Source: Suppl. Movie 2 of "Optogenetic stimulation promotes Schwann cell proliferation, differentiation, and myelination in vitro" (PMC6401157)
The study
The authors put a calcium-permeable, light-gated channel (CatCh, a channelrhodopsin variant) into cultured mouse Schwann cells, the glia of peripheral nerves, and test what optogenetic stimulation (OS) with blue light does to them.

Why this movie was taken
It compares stimulated cells with and without drugs acting on internal calcium stores. All cells come from CatCh-transfected cultures loaded with the calcium dye Oregon Green 488 BAPTA-1 AM (greyscale, brighter when calcium rises). Six labelled panels. Top: OS (no drug), U73122 (phospholipase C inhibitor), U73433 (its weakly active or inactive analogue). Bottom: Thaps. (thapsigargin, blocks the calcium pump that refills stores), Thaps. + caffeine (ryanodine receptor agonist), Thaps. + dantrolene (ryanodine receptor antagonist). Confocal imaging; the methods give one image per second for 5 min, with light from an optic fibre in a 10 s on/50 s off pattern. No clock is printed, and how much of the recording is shown is not stated. Scale bar 50 µm.

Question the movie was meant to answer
Does dye brightness in the cells change over time during light stimulation, and does this differ between drug treatments?

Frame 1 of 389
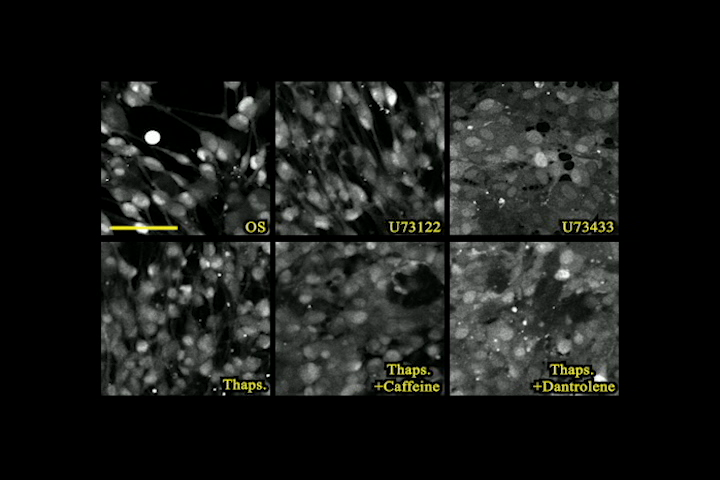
These are cultured Schwann cells, the glia that wrap and support peripheral axons, here without axons. In the OS and U73122 cultures many show the typical bipolar form, a spindle-shaped body drawn out into thin processes. The U73433 and two combined-drug cultures look flatter and more confluent, perhaps partly because of broader Schwann cells or contaminating fibroblasts.

A resting cell keeps cytosolic calcium very low by pumping it out or into the endoplasmic reticulum. Blue light opens CatCh, letting calcium in and depolarizing the membrane. That entry could be amplified from the stores through ryanodine receptors, or through IP3 receptors if phospholipase C is engaged; in cultured astrocytes, CatCh-evoked rises came largely from thapsigargin-sensitive stores (PMC4169180). The drugs test these routes: U73122 blocks phospholipase C, with U73433 as its control; thapsigargin lets the stores run down, and caffeine or dantrolene pushes or restrains ryanodine receptors.

The dye already fills cell bodies in every culture, brightest over rounded somata and probably nuclei, and fainter in thin processes and flat cells. This is a starting level only: a single-wavelength dye also reflects loading and cell thickness, so brightness differences between cultures are not calcium differences. The sharp, uniform disc in the OS panel is probably a rounded cell at display saturation. It cannot be read for calcium, and nothing marks when the light is on.

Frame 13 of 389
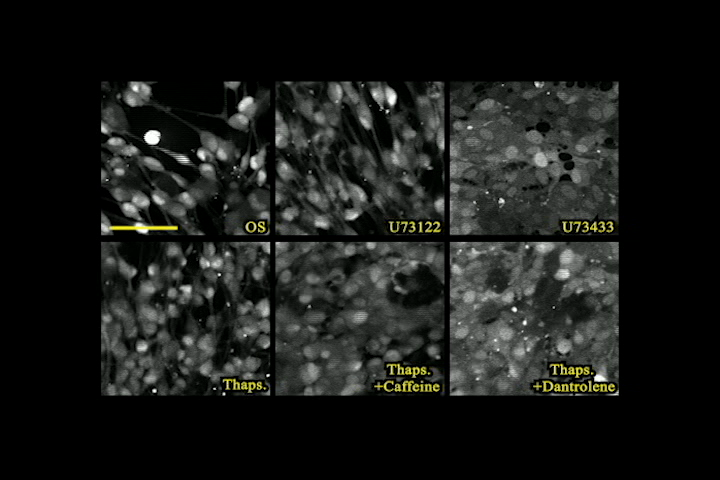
One Schwann cell in the drug-free OS culture is starting a calcium rise, while most of its neighbours stay at their starting level. This bipolar cell, beside the bright disc, holds steady and then brightens sharply along its soma and process, as alternating lines because two successive images are mixed. The jump fits CatCh opening and calcium entering faster than the pumps can remove it. Uneven CatCh expression could explain why one cell responds first; it cannot yet be said whether stores amplify the entry.

An oval cell in the caffeine culture begins to brighten in the same mixed image. A ryanodine receptor agonist has little to release from emptied stores, so entry is the likelier source, though a spontaneous change is possible.

Two cells move the other way: a small bright cell in the dantrolene culture and a pale oval in the U73433 culture both fade, perhaps clearing calcium raised before the recording began. No culture shows a general rise, so drug effects cannot be compared.

The OS disc opens a notch, with a dimmer lobe beside it, as a saturated rounded cell would when part of it falls back into range.

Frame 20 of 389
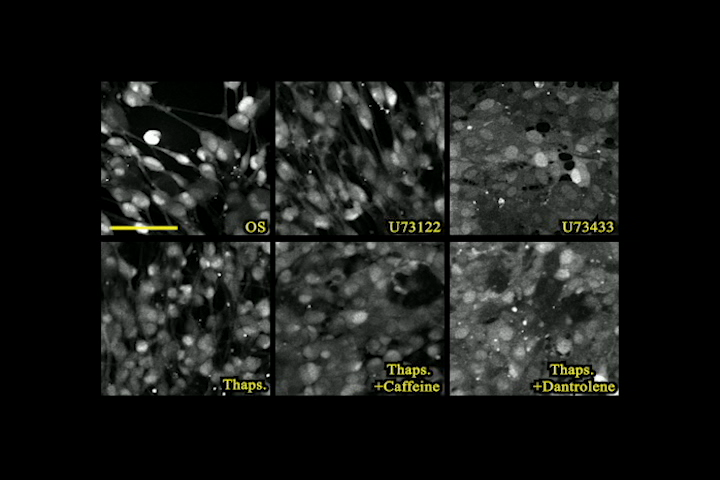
One cell in the U73433 culture, bordering the dark gaps in the layer, has now raised its calcium abruptly, by about two thirds from one acquired image to the next. The spacing of the images is not stated, so no speed in seconds follows. The rise fills the whole cell: an oval that is probably the nucleus becomes brightest, with the thinner cytoplasm around it also up. Calcium passes readily through nuclear pores, and the thick nuclear region holds more dye in the light path. CatCh opening, perhaps amplified by stores, could produce this jump, but so could a spontaneous transient, as its neighbours barely change.

In the drug-free OS culture, the bipolar cell holds its rise and several others now start theirs: its spindle-shaped neighbour, the rounded soma at the far edge of the cell-free gap, and the cell beside that soma. Onsets so close together suggest a shared trigger or a signal passing between cells.

Elsewhere responses are single: a small patch next to a bright soma in the U73122 culture jumps, a soma in the thapsigargin culture brightens modestly, and the caffeine-treated oval cell is about a third above its start.

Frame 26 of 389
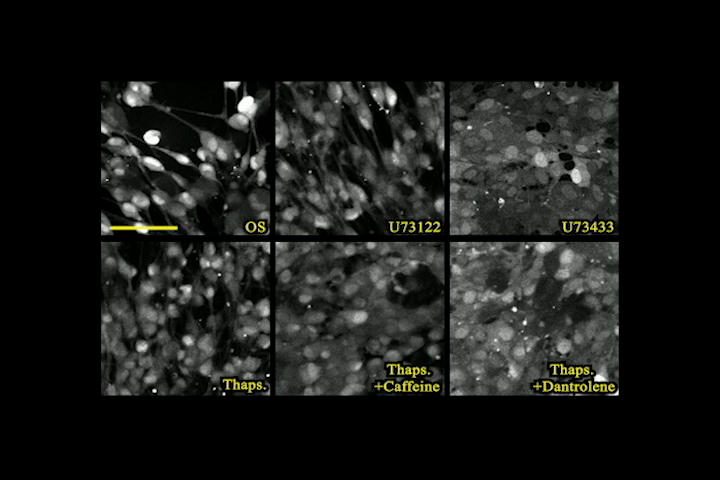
The drug-free OS culture is now responding as a group. The rounded soma at the far edge of the cell-free gap climbs to saturation, nearly doubling its starting brightness, and the spindle-shaped neighbour of the first responder reaches about 75% above its own. The first bipolar cell stays high, and somata in the cluster between them begin to rise, as does the cell pressed against the rounded soma. Together they lift the brightness of the whole culture.

Most of these rises build over about two images, soon after the bipolar cell's. They span tens of micrometres and lie along cells linked by processes. A light pulse reaching cells with different CatCh levels could give this staggered group, but so could calcium or ATP signals spreading between them; without a known interval between images I can't choose.

In the U73433 culture the responder keeps both its probable nucleus and its cytoplasm high. In the U73122 culture the bright patch has already lost most of its rise, so that event was brief. The thapsigargin culture's soma and the caffeine-treated oval cell hold their modest rises.

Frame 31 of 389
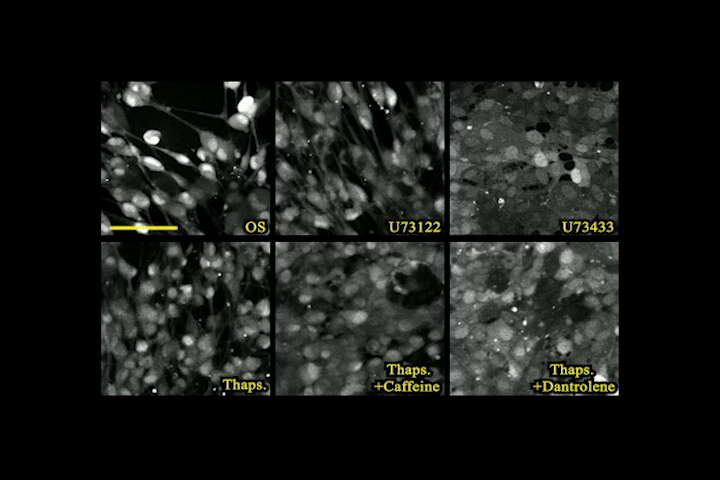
Another Schwann cell joins the response in the drug-free OS culture: a rounded soma in the cluster between the bipolar responder and the rounded soma across the gap steps up clearly, last in the sequence so far. The cell pressed against the rounded soma also gains a little more. The earliest responders have stopped rising, and the rounded soma and the spindle-shaped cell are at or just past their peaks, so entry or release in them is now roughly matched by the pumps. Oregon Green BAPTA-1 binds calcium tightly (dissociation constant about 0.17 µM, PMC4285738), and the brightest cells are also clipped, so further rises there could be hidden.

In the U73433 culture, the responder's probable nucleus and cytoplasm have both begun to dim, so this cell is starting to clear its calcium while the OS culture is near its peak.

The U73122 patch is back at its starting level. The caffeine-treated oval cell slips slightly, and the thapsigargin culture's soma keeps its small rise. These are isolated cells, with no group response like that in the drug-free culture.

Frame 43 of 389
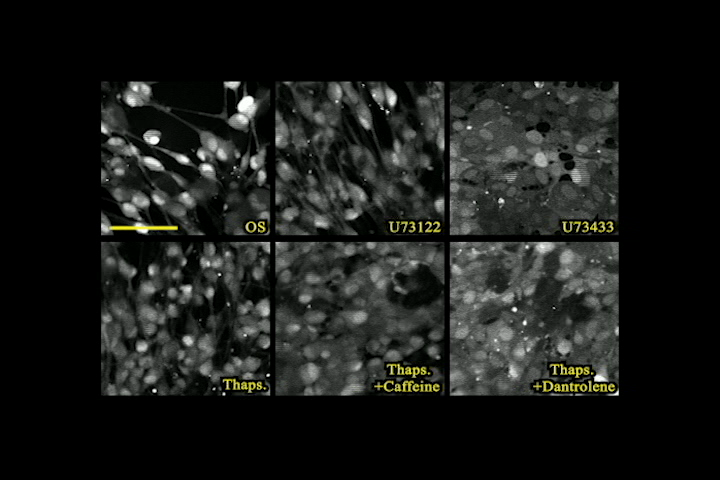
A second cell in the U73433 culture is starting a calcium rise as the first one clears. This spindle-shaped cell, in a darker part of the layer some cells away, had blended into its surroundings and now stands out as alternating bright lines, the mixing of two successive images. The cells between the two stay unchanged, so nothing visible passes from one to the other.

The first responder's nucleus and cytoplasm dim together by a further step and then turn striped as the fall continues. Its working store pumps and plasma-membrane extrusion probably both take part. One cell rising while another falls argues against a shared trigger for these two.

In the OS culture, the late cluster soma peaks and then the whole group starts a slow decline: the rounded soma and spindle-shaped cell slip from their maxima, while the bipolar cell changes least. Entry or release is therefore beginning to lose to the pumps across the group.

The caffeine-treated oval cell also slips back. The thapsigargin culture's soma keeps its small rise, and the U73122 culture shows no rise.

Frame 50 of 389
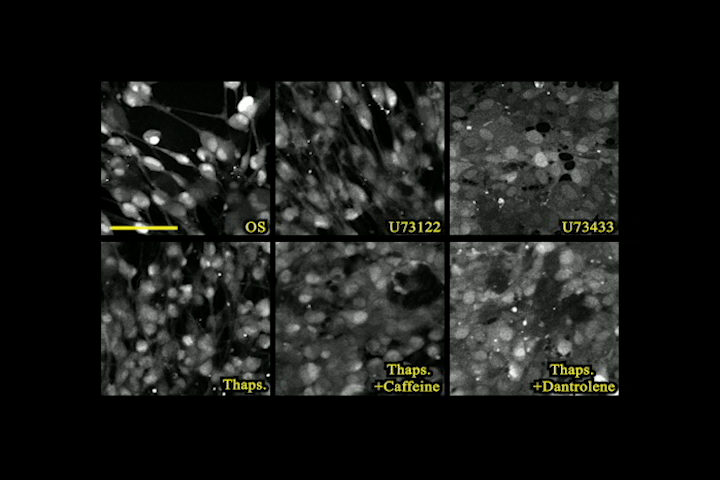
The first responder in the U73433 culture has finished clearing its calcium: its nucleus and cytoplasm fade back to their starting level. Its rise was abrupt and its fall spread over several images, as expected when entry or release stops and pumps then work through the calcium in the cytosol and on buffers, including the dye. The spindle-shaped cell does not follow it yet; it gains slightly and holds about half again above its starting level.

In the dantrolene culture, two neighbouring cells step up together, one of them abruptly and the other from a level that had already crept upward. With store pumps blocked and ryanodine receptors restrained, entry through CatCh or store-operated channels is the likeliest source, though a spontaneous change is possible.

In the OS culture the disc has resolved into a grey cell body around a smaller saturated core, a rounded cell dimming through falling calcium or dye loss. The group of responders keeps declining slowly, the rounded soma less visibly because it is clipped.

The U73122 culture stays near its starting level.

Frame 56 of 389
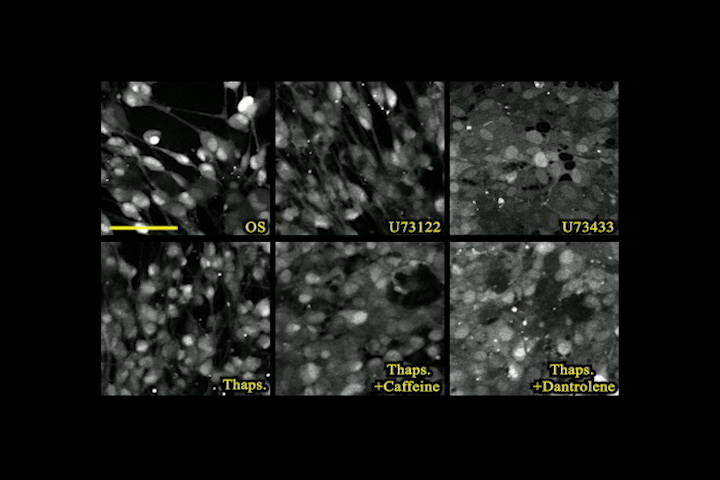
Two cells in thapsigargin-treated cultures now raise their calcium. The oval cell in the caffeine culture, which had risen early and then slipped back, climbs again by about a fifth, and a rounded cell at the edge of the thapsigargin culture brightens by a similar amount. In the dantrolene culture, the pair that stepped up just before gains a little more. Store pumps are blocked in all three, so entry through CatCh or through store-operated channels is the likeliest source. In CatCh-expressing astrocytes, thapsigargin alone slowly raised calcium without any light (PMC4169180), so light need not be the cause. The caffeine cell shows that one cell can rise twice under thapsigargin, with only partial recovery between.

The spindle-shaped cell in the U73433 culture keeps its raised level, unlike the first responder there, which has already recovered. One culture therefore contains both a transient and a sustained response.

The OS responders go on declining slowly and together; the bipolar cell falls least. The U73122 culture shows no clear change.

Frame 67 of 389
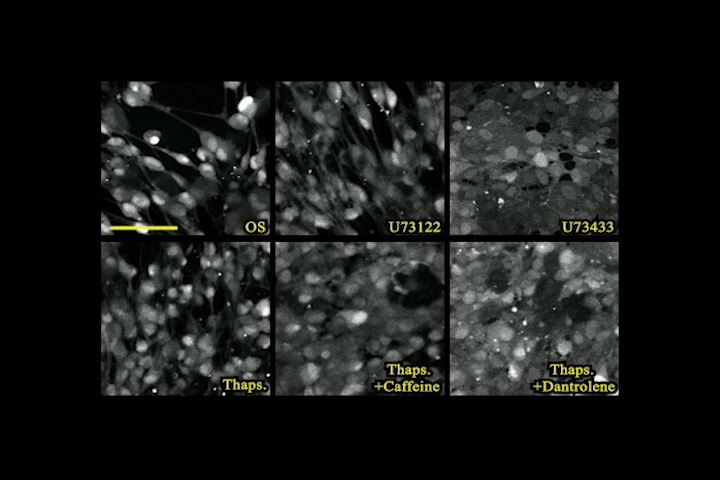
The edge cell of the thapsigargin culture and the oval cell of the caffeine culture complete their calcium rises. The edge cell reaches roughly a third above its start and levels off. The oval cell climbs further, to almost two thirds above its own start, brighter than in its first rise. The cells around each stay nearly level. The rises could come from CatCh, which needs no filled stores, or from store-operated entry, which depleted stores trigger in many cells; a spontaneous change is also possible. With store pumps blocked, both cells must rely mainly on extrusion across the plasma membrane to recover. The dantrolene pair is at or just past its peak.

In the drug-free OS culture the group decline continues. The rounded soma across the gap has lost more than half of its rise and the spindle-shaped cell about three quarters, while the bipolar responder keeps nearly two thirds of its own. Clearance therefore differs between cells that rose close together.

The U73433 spindle cell still holds its level. The U73122 culture shows no clear change.

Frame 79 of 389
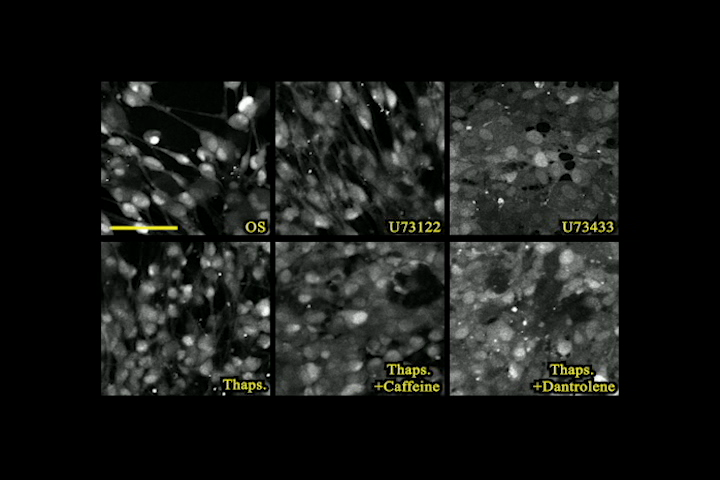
An elongated cell near the margin of the U73433 culture has abruptly raised its calcium. It holds level, appears as alternating lines from mixed images, then stays clearly brighter, about 60% up. It is a third responder, well away from the spindle-shaped cell, which is still elevated and only now starting to dim. Adjacent cells hold level, so this is again a single-cell event without a spreading wave. Either a light pulse through CatCh or spontaneous release could have set it off.

In the dantrolene culture, a cell near the dark gaps has been brightening step by step and is now at its highest. Such a slow climb differs from the abrupt jumps and fits entry slightly outpacing extrusion when the stores cannot take calcium up. The thapsigargin edge cell and the caffeine-treated oval cell pass their peaks and dim slightly.

In the OS culture the rounded soma and the spindle-shaped cell have lost most of their rise; the bipolar responder retains about half. The culture as a whole is back at its starting brightness. The U73122 culture shows no lasting rise and has faded slightly throughout, probably from dye bleaching.

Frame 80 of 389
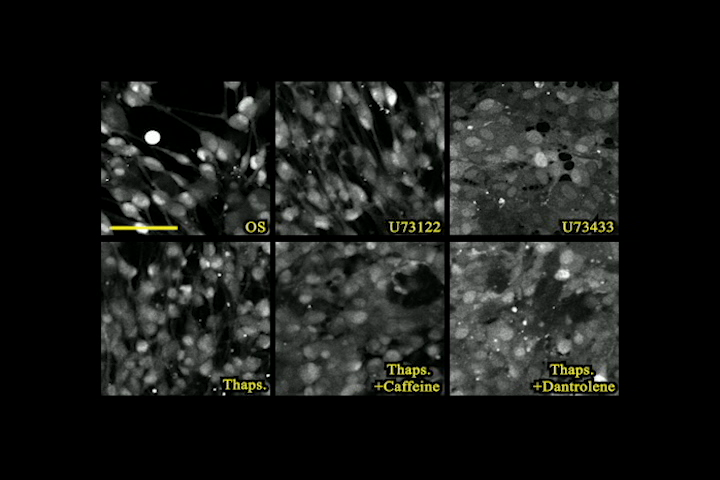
The recording restarts here, so the simultaneous fall in brightness is not the cells clearing calcium. Every culture returns within one frame to its exact appearance in the opening image: the bipolar and spindle-shaped OS cells drop to their starting level, the elongated and spindle-shaped U73433 cells fade into their layer, the caffeine-treated oval cell and the thapsigargin edge cell dim, and the small dantrolene cell that had faded is bright again. No shared physiology links these separate cultures. Pumps emptied the first U73433 responder over several images, and blocked store pumps could not clear calcium this fast.

The rounded OS cell also reappears as a whole saturated disc, simply because the first image is back; it says nothing about a new light pulse.

One pass therefore contains only 13 acquired images of each culture. If they were consecutive at one per second they would cover about 13 s; if they were sampled from the 5 min recording, much longer. The durations of these calcium rises in seconds cannot be read, nor can their timing relative to light.

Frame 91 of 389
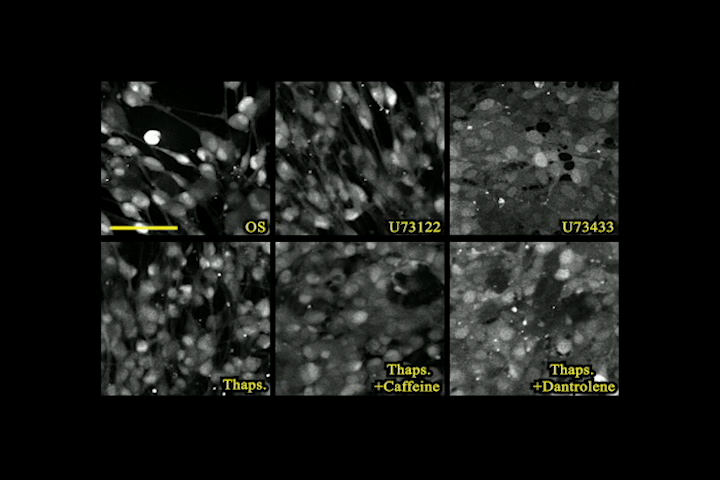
The first bipolar Schwann cell of the drug-free OS culture is raising its calcium again. Its soma and process hold level through two images and then brighten together by well over half in the third, while the neighbouring somata stay near their starting level. That would fit entry through CatCh outrunning the pumps, perhaps with help from the stores. However, each image matches its counterpart in the opening pass, so this is a replay and says nothing about whether the cell can respond twice.

Seen again, the caffeine-treated oval cell rises in the same image as the bipolar cell, by about a quarter. A cell in the dantrolene culture creeps upward, while its small bright neighbour near the dark gap and a pale oval in the U73433 culture fade. Calcium is therefore moving in both directions before most of the OS cells respond, which suggests that some of these changes are spontaneous rather than driven by light.

The saturated rounded OS cell opens its notch as before. The U73122 culture shows no clear change.

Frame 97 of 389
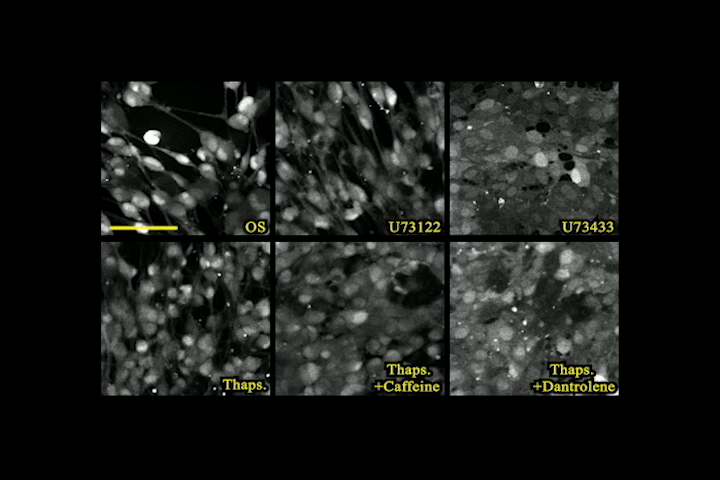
The first responder in the U73433 culture, beside the dark gaps, is seen raising its calcium again. It stays level and then jumps between one image and the next. Its probable nucleus becomes brightest and the cytoplasm curving round it rises too, while neighbours, including an already bright oval cell nearby, stay level. The image is the same as in the first pass, so it should not be counted as evidence that the cell refilled its stores and fired twice.

In that same image, the spindle-shaped neighbour of the OS bipolar responder and the rounded soma across the cell-free gap begin to rise. Two separate cultures change at the same position in the sequence. A common light schedule could produce that, but the panels may not be aligned in time, and one isolated U73433 cell could also fire by chance.

The U73122 culture has one response here, a small patch beside a bright soma that jumps by about half. It shows that calcium can still rise under the phospholipase C blocker, at least locally. A soma in the thapsigargin culture gains modestly, and the caffeine-treated oval cell stays raised.

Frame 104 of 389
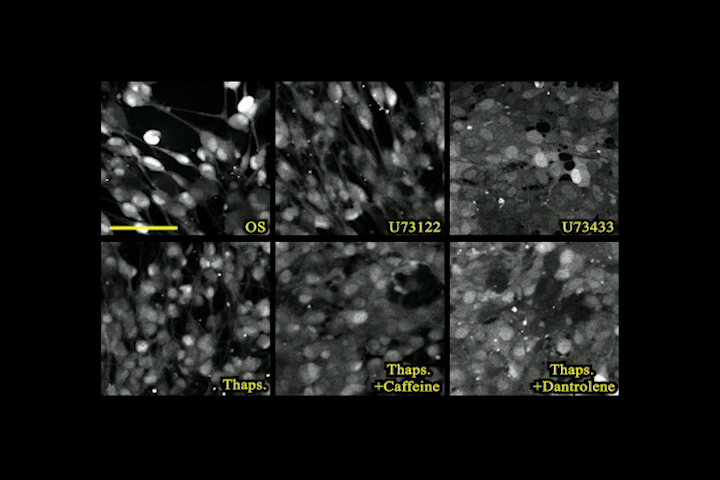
The drug-free OS culture responds as a group. The rounded soma across the cell-free gap, which had begun to rise, now climbs to saturation, and the spindle-shaped neighbour of the bipolar responder reaches its peak in the same step. The cluster of somata between them brightens as well, by about 15%, and the cell pressed against the rounded soma starts up. The pair lies well over a cell length apart. A shared trigger such as light would explain the common step. A signal passed between cells can't be ruled out, because the time between images is unknown and processes connect many of them.

The images repeat those of the first pass, so these are not new responses.

In the U73433 culture, the responder's probable nucleus and cytoplasm stay high together. In the U73122 culture, the patch that jumped just before is already fading, so that response lasted little more than one image. The thapsigargin culture's soma and the caffeine-treated oval cell keep modest rises, isolated within otherwise steady layers.

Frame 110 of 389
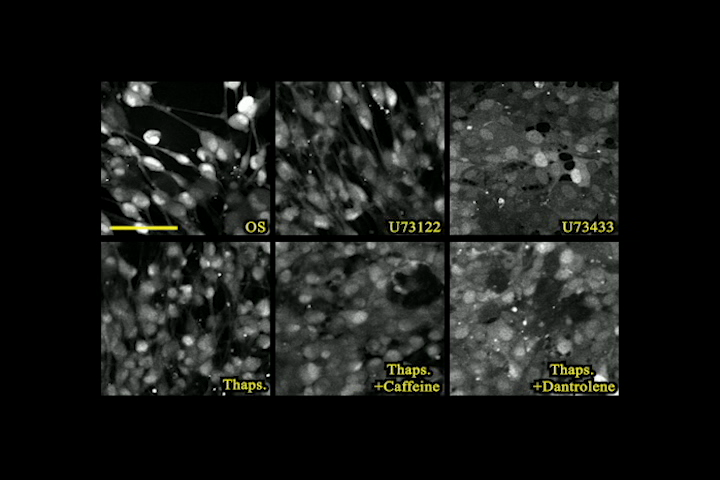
One more Schwann cell in the drug-free OS culture joins the response: a soma in the cluster between the bipolar responder and the rounded soma across the gap steps up by nearly a fifth, after the others have reached their peaks. The rounded soma stays saturated and the bipolar cell high, while the spindle-shaped neighbour is just past its maximum. The order is thus bipolar cell, then spindle and rounded soma, then cluster soma. Graded CatCh level or store readiness could set such delays, as could a signal travelling through the group.

In the U73433 culture, the first responder has begun to dim in both its probable nucleus and its cytoplasm, so clearance starts there while the OS culture is still near its peak.

These images repeat the first pass and add no independent evidence. The U73122 culture has returned to its starting level. The thapsigargin-treated cultures show only the modest holds already seen in single cells. Suppression by the drugs would fit, but one field of each culture cannot credit them.

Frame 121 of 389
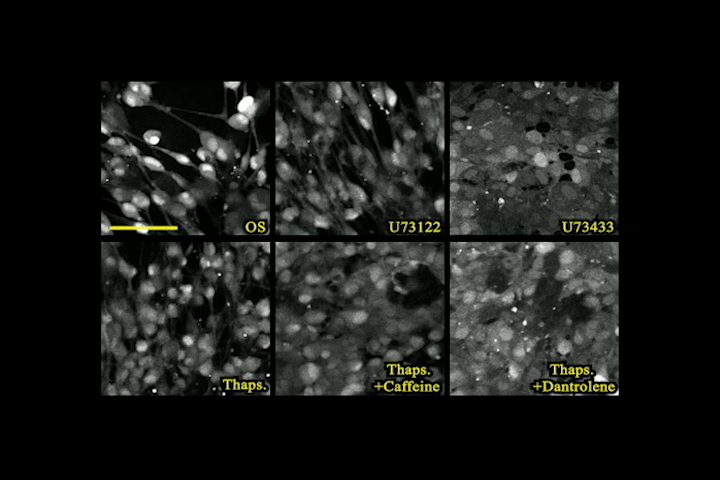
Two Schwann cells in the U73433 culture change calcium in opposite directions. The first responder, beside the dark gaps, dims in two steps, its probable nucleus and cytoplasm together, and ends only slightly above its starting level. In the second step, the spindle-shaped cell in the darker part of the layer brightens by nearly half. The cells between them, including the already bright oval one, stay level, so nothing visible passes from one to the other. One cell is probably clearing calcium through its pumps while the other's entry or store release has just begun, which a single shared trigger would not easily explain.

In the drug-free OS culture, the cluster soma reaches its peak and then the group begins a slow decline, most visible in the spindle-shaped cell and least in the bipolar one. The caffeine-treated oval cell also slips back.

These images repeat the first pass and shouldn't be counted as second responses. The thapsigargin culture's soma keeps its small rise, and the U73122 culture shows none.

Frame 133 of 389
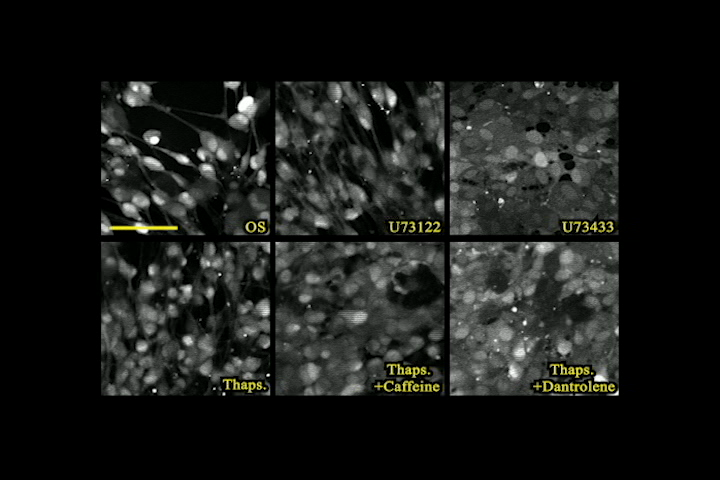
Two neighbouring cells in the dantrolene culture raise their calcium together, one abruptly and one from an already creeping level, while most of the layer stays steady. With stores depleted by thapsigargin and ryanodine receptors restrained, entry through CatCh or store-operated channels would be the likeliest source, though a spontaneous change is possible.

The caffeine-treated oval cell and the thapsigargin edge cell turn striped at the end, as both step up between the two images being mixed. Fainter stripes cross steady or slowly fading somata in the other cultures at the same time, so the size of the step separates these two cells from mixing alone.

In the U73433 culture, the first responder fades back to its starting level, its calcium cleared, but the spindle-shaped cell gains slightly and holds. Clearance and sustained elevation thus coexist in one culture, perhaps because entry continues in one cell and has stopped in the other.

The OS responders go on declining slowly. The U73122 culture stays level. These images repeat the first pass, so none is a new response.

